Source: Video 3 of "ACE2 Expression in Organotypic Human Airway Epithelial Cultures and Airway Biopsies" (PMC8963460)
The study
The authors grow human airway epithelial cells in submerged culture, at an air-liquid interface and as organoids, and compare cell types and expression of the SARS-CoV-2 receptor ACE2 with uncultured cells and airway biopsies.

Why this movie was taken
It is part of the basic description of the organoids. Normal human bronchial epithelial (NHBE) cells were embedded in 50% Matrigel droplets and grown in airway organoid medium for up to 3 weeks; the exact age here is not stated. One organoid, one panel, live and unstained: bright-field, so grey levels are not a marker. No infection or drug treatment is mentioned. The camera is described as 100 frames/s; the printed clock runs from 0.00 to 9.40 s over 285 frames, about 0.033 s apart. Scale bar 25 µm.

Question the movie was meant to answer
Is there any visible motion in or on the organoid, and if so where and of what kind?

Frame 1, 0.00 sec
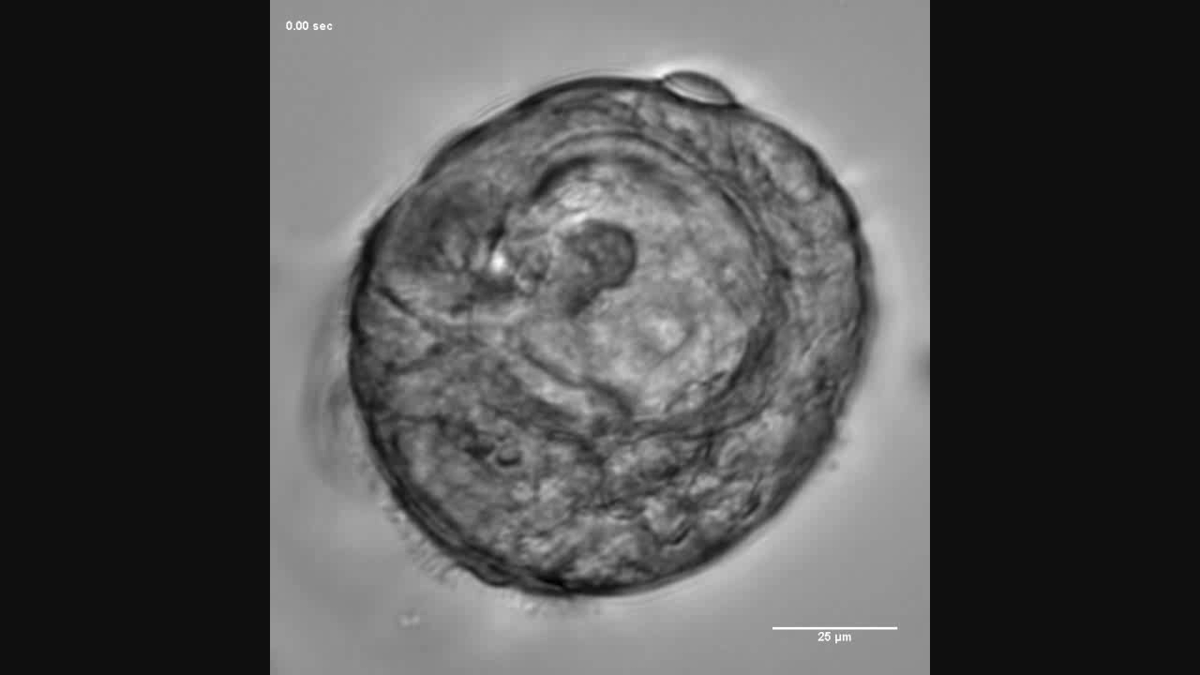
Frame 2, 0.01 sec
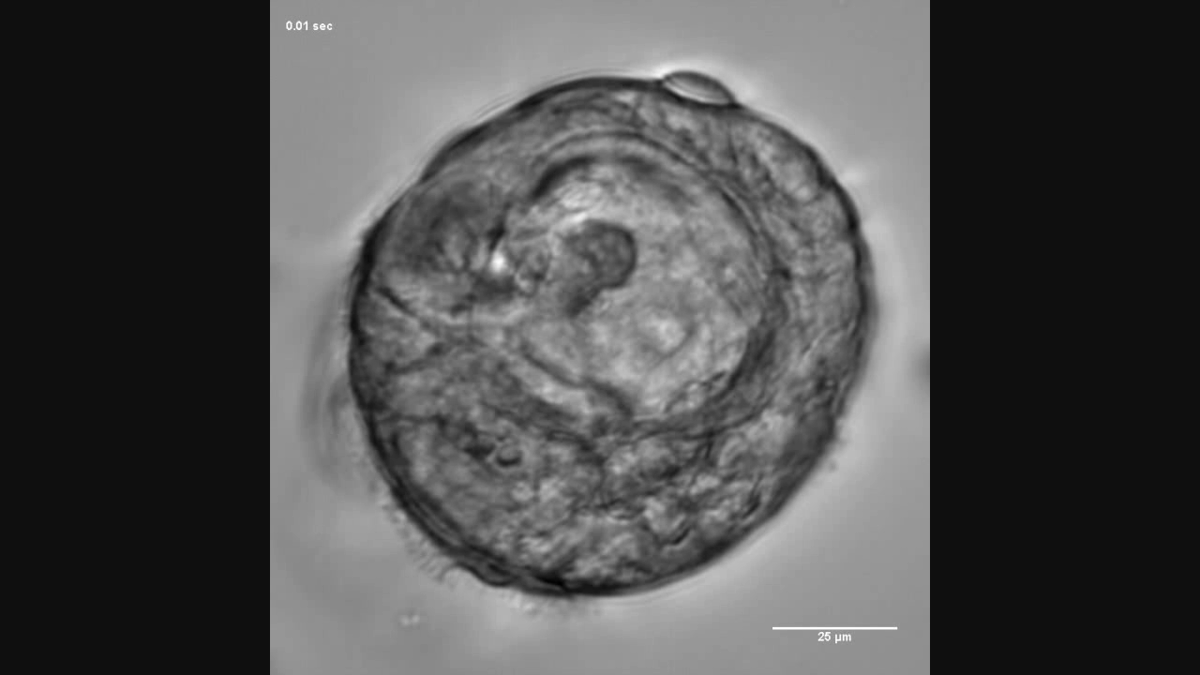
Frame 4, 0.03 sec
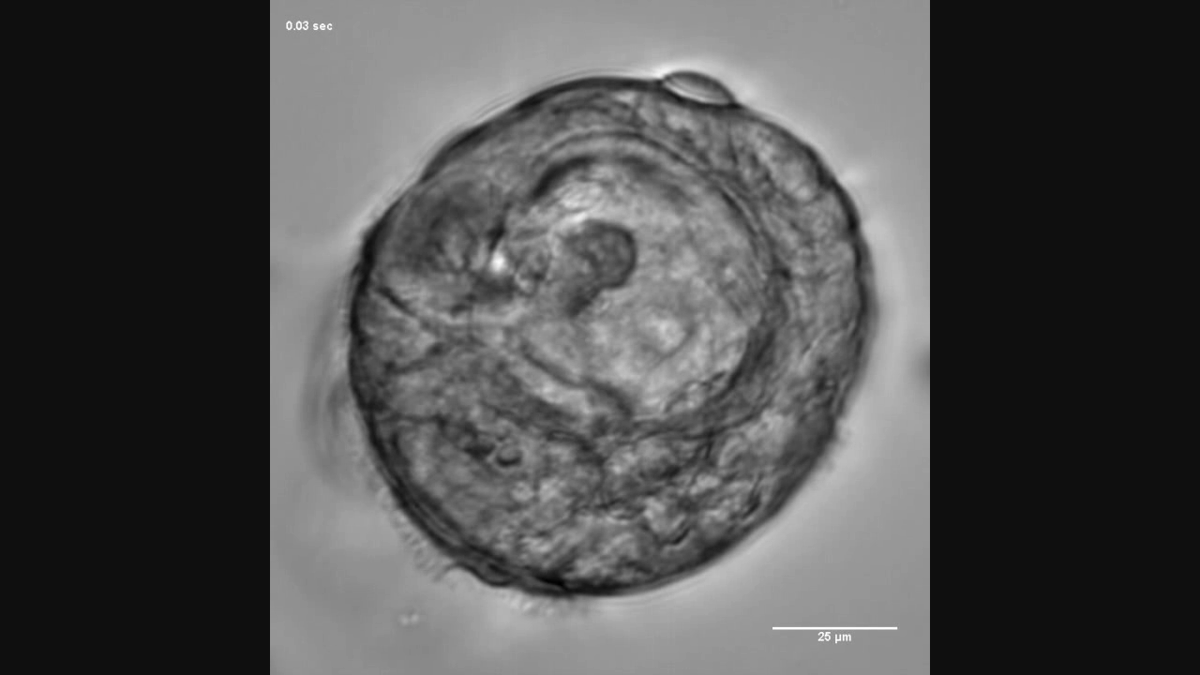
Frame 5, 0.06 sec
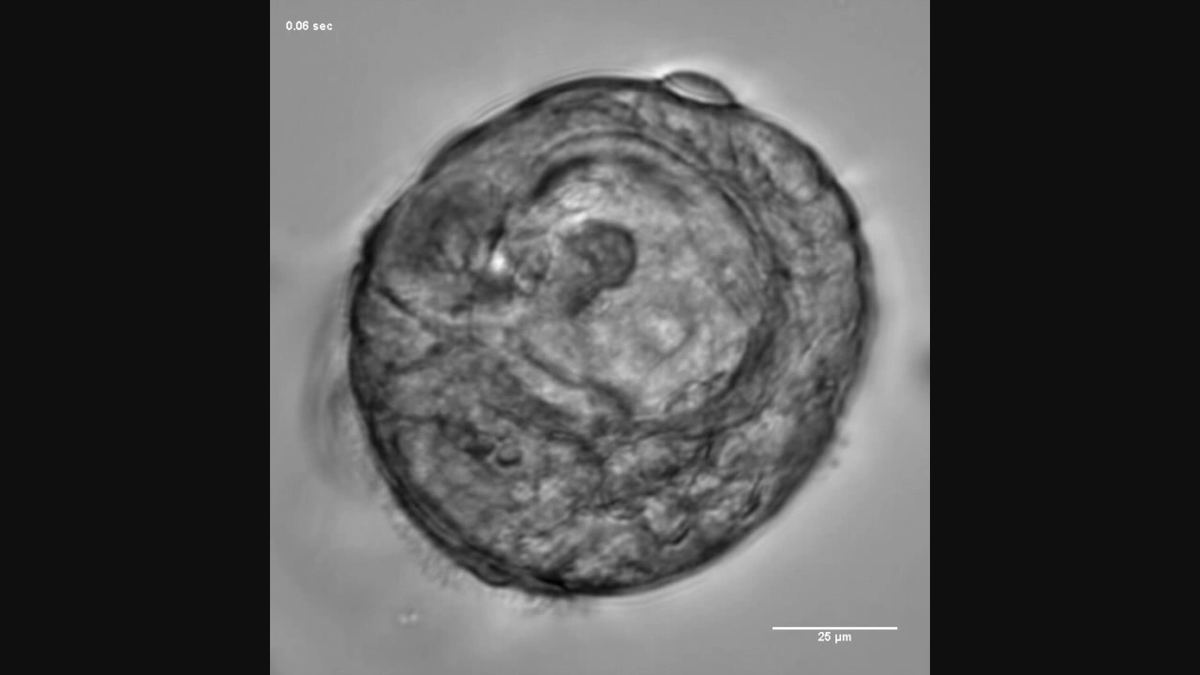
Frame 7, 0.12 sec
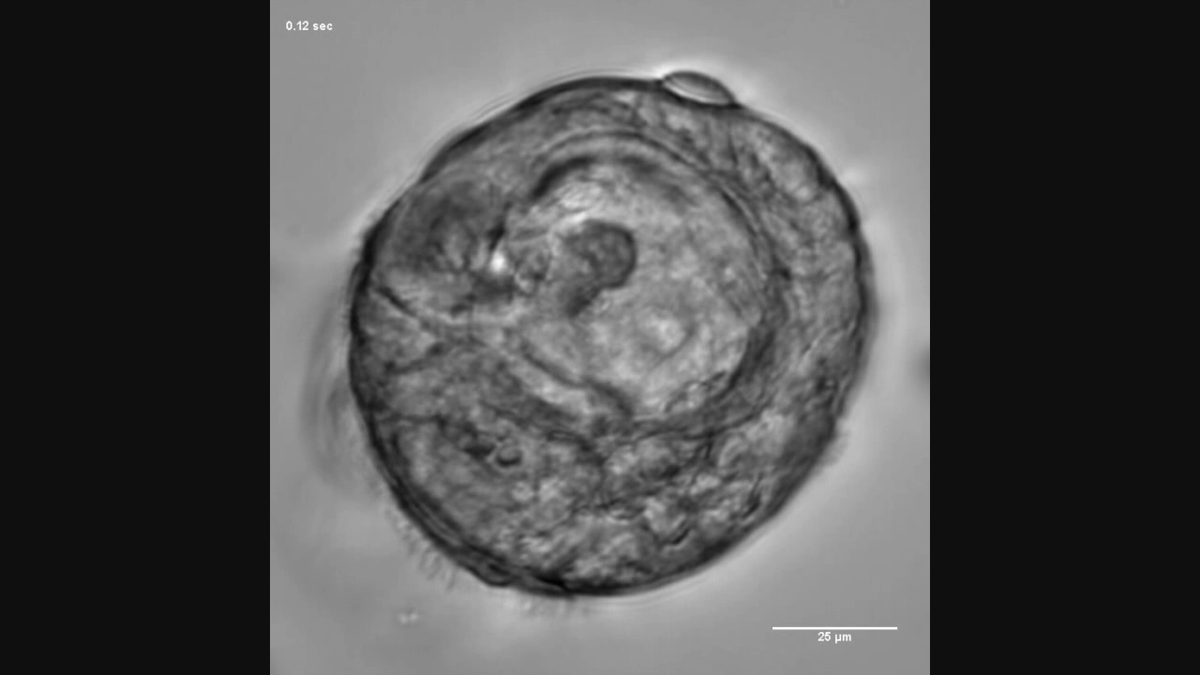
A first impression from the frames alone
Beat rate appears to step up along one continuous fringe (about 4.7, 5.3, then 5.6 per second). The notes list the rates as different patches, but their order along the outline is monotonic. Over 9.4 s the frequency resolution is about 0.1 per second, so these steps are probably resolvable. Established: chains of weakly coupled oscillators with a gradient in natural rate can form frequency plateaus separated by phase slips. Inference: the fringe may be locally locked within plateaus, with slips where they meet, which would explain why no wave runs along it. Neighbours at 4.7 and 5.3 per second should slip about every 1.7 s. A chance ordering of three independent cells is equally possible.

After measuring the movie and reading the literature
Airway organoid cilia beat in small rate patches
Along the outer fringe of one airway organoid, short stretches of cilia beat at different rates (about 3.6 to 5.6 per second), but the rates go up and down rather than climbing in steps, and regular slipping between neighbours was absent at 3 of the 4 sharp borders tested and ambiguous at the fourth.

What went against the reading comes first. At one sharp border (arc 567, 3.7 against 5.6 Hz) the slip test was positive in 6 of 10 window choices. Seven of 21 blocks do not hold their rate between the movie's halves. Coupling weaker than about a third of the rate difference could be missed.

The first reader saw beat rates climbing from bottom wall to left flank and proposed a weakly coupled chain. The three rates are there: about 4.2-5.0, 5.2-5.4 and 5.6 Hz. The climb is not shown. Of 20 steps along the unrolled edge, 7 go up and 8 down; between lower left and flank the rate falls to 3.7 Hz. Correlation with position is -0.17 over all blocks and 0.37 (p 0.19) over the 14 stable ones. Three sampled places made the trend.

Some steps are sharp. Ten of 20 exceed 0.5 Hz, three with stable blocks on both sides. At arc 567 the two rhythms exchange within about 2.4 µm.

Coupled neighbours should linger and slip. At three of four borders, including one with an unstable upper side, none of 10 choices showed this. Simulated pairs in real background show that strong coupling would have been found at 277, 567 and 680. At 567, amplitude and phase are modulated together on the fast side only, as leaked signal would do, and 3.7 Hz power spills across; mixing is likelier than coupling, but this is not settled. I withdraw my former non-neighbour control, because its far end shares the near flank's rhythm.

The plain explanation is separate ciliated cells or small groups with their own rates, partly overlapping in depth. Phase agreement fades by about 10 µm. A mosaic also appears in both other bright-field movies: 4 of 5 sites stable in Video4, 5 of 7 in Video2. The paper's stained organoid carries separate ciliated tufts. No cell borders are visible here, so matching stretch to cell is inference; the cause of the rate differences is untested.

A loose end: both ends of the 5.6 Hz stretch are coherent in 16 of 16 window pairs at the 95% level, 11 of 16 at the strictest, with one phase measure contradicting it. Weak local waves also run along parts of the fringe.

The paper reports beating on both surfaces; I found no rates in what I read. Rate patches with local coherence are described in zebrafish nose (PMC9940908). What is left is one human organoid showing the same kind of pattern.

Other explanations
(1) Coupled chain with ordered plateaus and slips along the fringe: 0.04. Against: no order shown, 3 of 4 borders silent. For: border 567, below.
(2) Coupling at border 567 alone: about 0.2. For: 6 of 10 choices significant, one even at the widest gap (11 px each side). Against: in the pairs tested, the fast side was modulated in both amplitude and phase in the closer pairs and the slow side in neither; in simulation, phase-only coupling gave no amplitude modulation and leaked signal gave both. 3.7 Hz power does spill into the first fast pixels. This favours mixing without proving it, since real coupling could also change amplitude. My earlier control, a "non-neighbouring" pair giving 0.21, is withdrawn: its far member is coherent with the near flank.
(3) Reported trend arises from sampling three sites: 0.9.
(4) Coding pulse: rejected for 277 and 567; possible contribution at 171.
(5) Aliasing: unlikely, since second harmonics follow their own stretches.

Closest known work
PMC9940908 (opened) is nearest: zebrafish nose, beat rate heterogeneous but in patches, patch rate matching single cells, coherence lost by about 20 µm, stable local wave directions. Left as new: only the setting, the outer surface of a human airway organoid, in one organoid edge-on. PMC6467870 (opened): coordination decays with distance in flat human airway cultures. PMC10394421 (opened): beat-rate maps in airway cultures. PMC5364668 (opened): outward-ciliated nasal spheroids, healthy mean 9.2-9.3 Hz; no within-spheroid map in passages read. PMC4113993, PMC3973360, PMC4740389 (abstracts only): flagellar synchrony and slips; gut pacemakers with a frequency gradient.

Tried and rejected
Ordered rise: not shown. Slips: 0/10, 0/10, 0/10 and 6/10 at four borders; other single choices at 277 gave p 0.59 and 0.087. Velocity-modulation test: null at 3 of 3 borders (p 0.39-0.72). Narrow-band border test set aside because filtering removes slip side-bands. The first noise-free simulation overstated sensitivity and is replaced by a check. "Vanished with a wider gap" at 567 was too strong: at the widest gap one width gave p 0.45, the other 0.02. "No wave runs along the fringe" is not right locally: weak travel (index up to 0.45, motionless wall within 0.08), rank correlation between movie quarters 0.23-0.63, only 3 of 6 pairs below p 0.05; at arc 585 all 4 quarters run one way, at 625 3 of 4 the other.

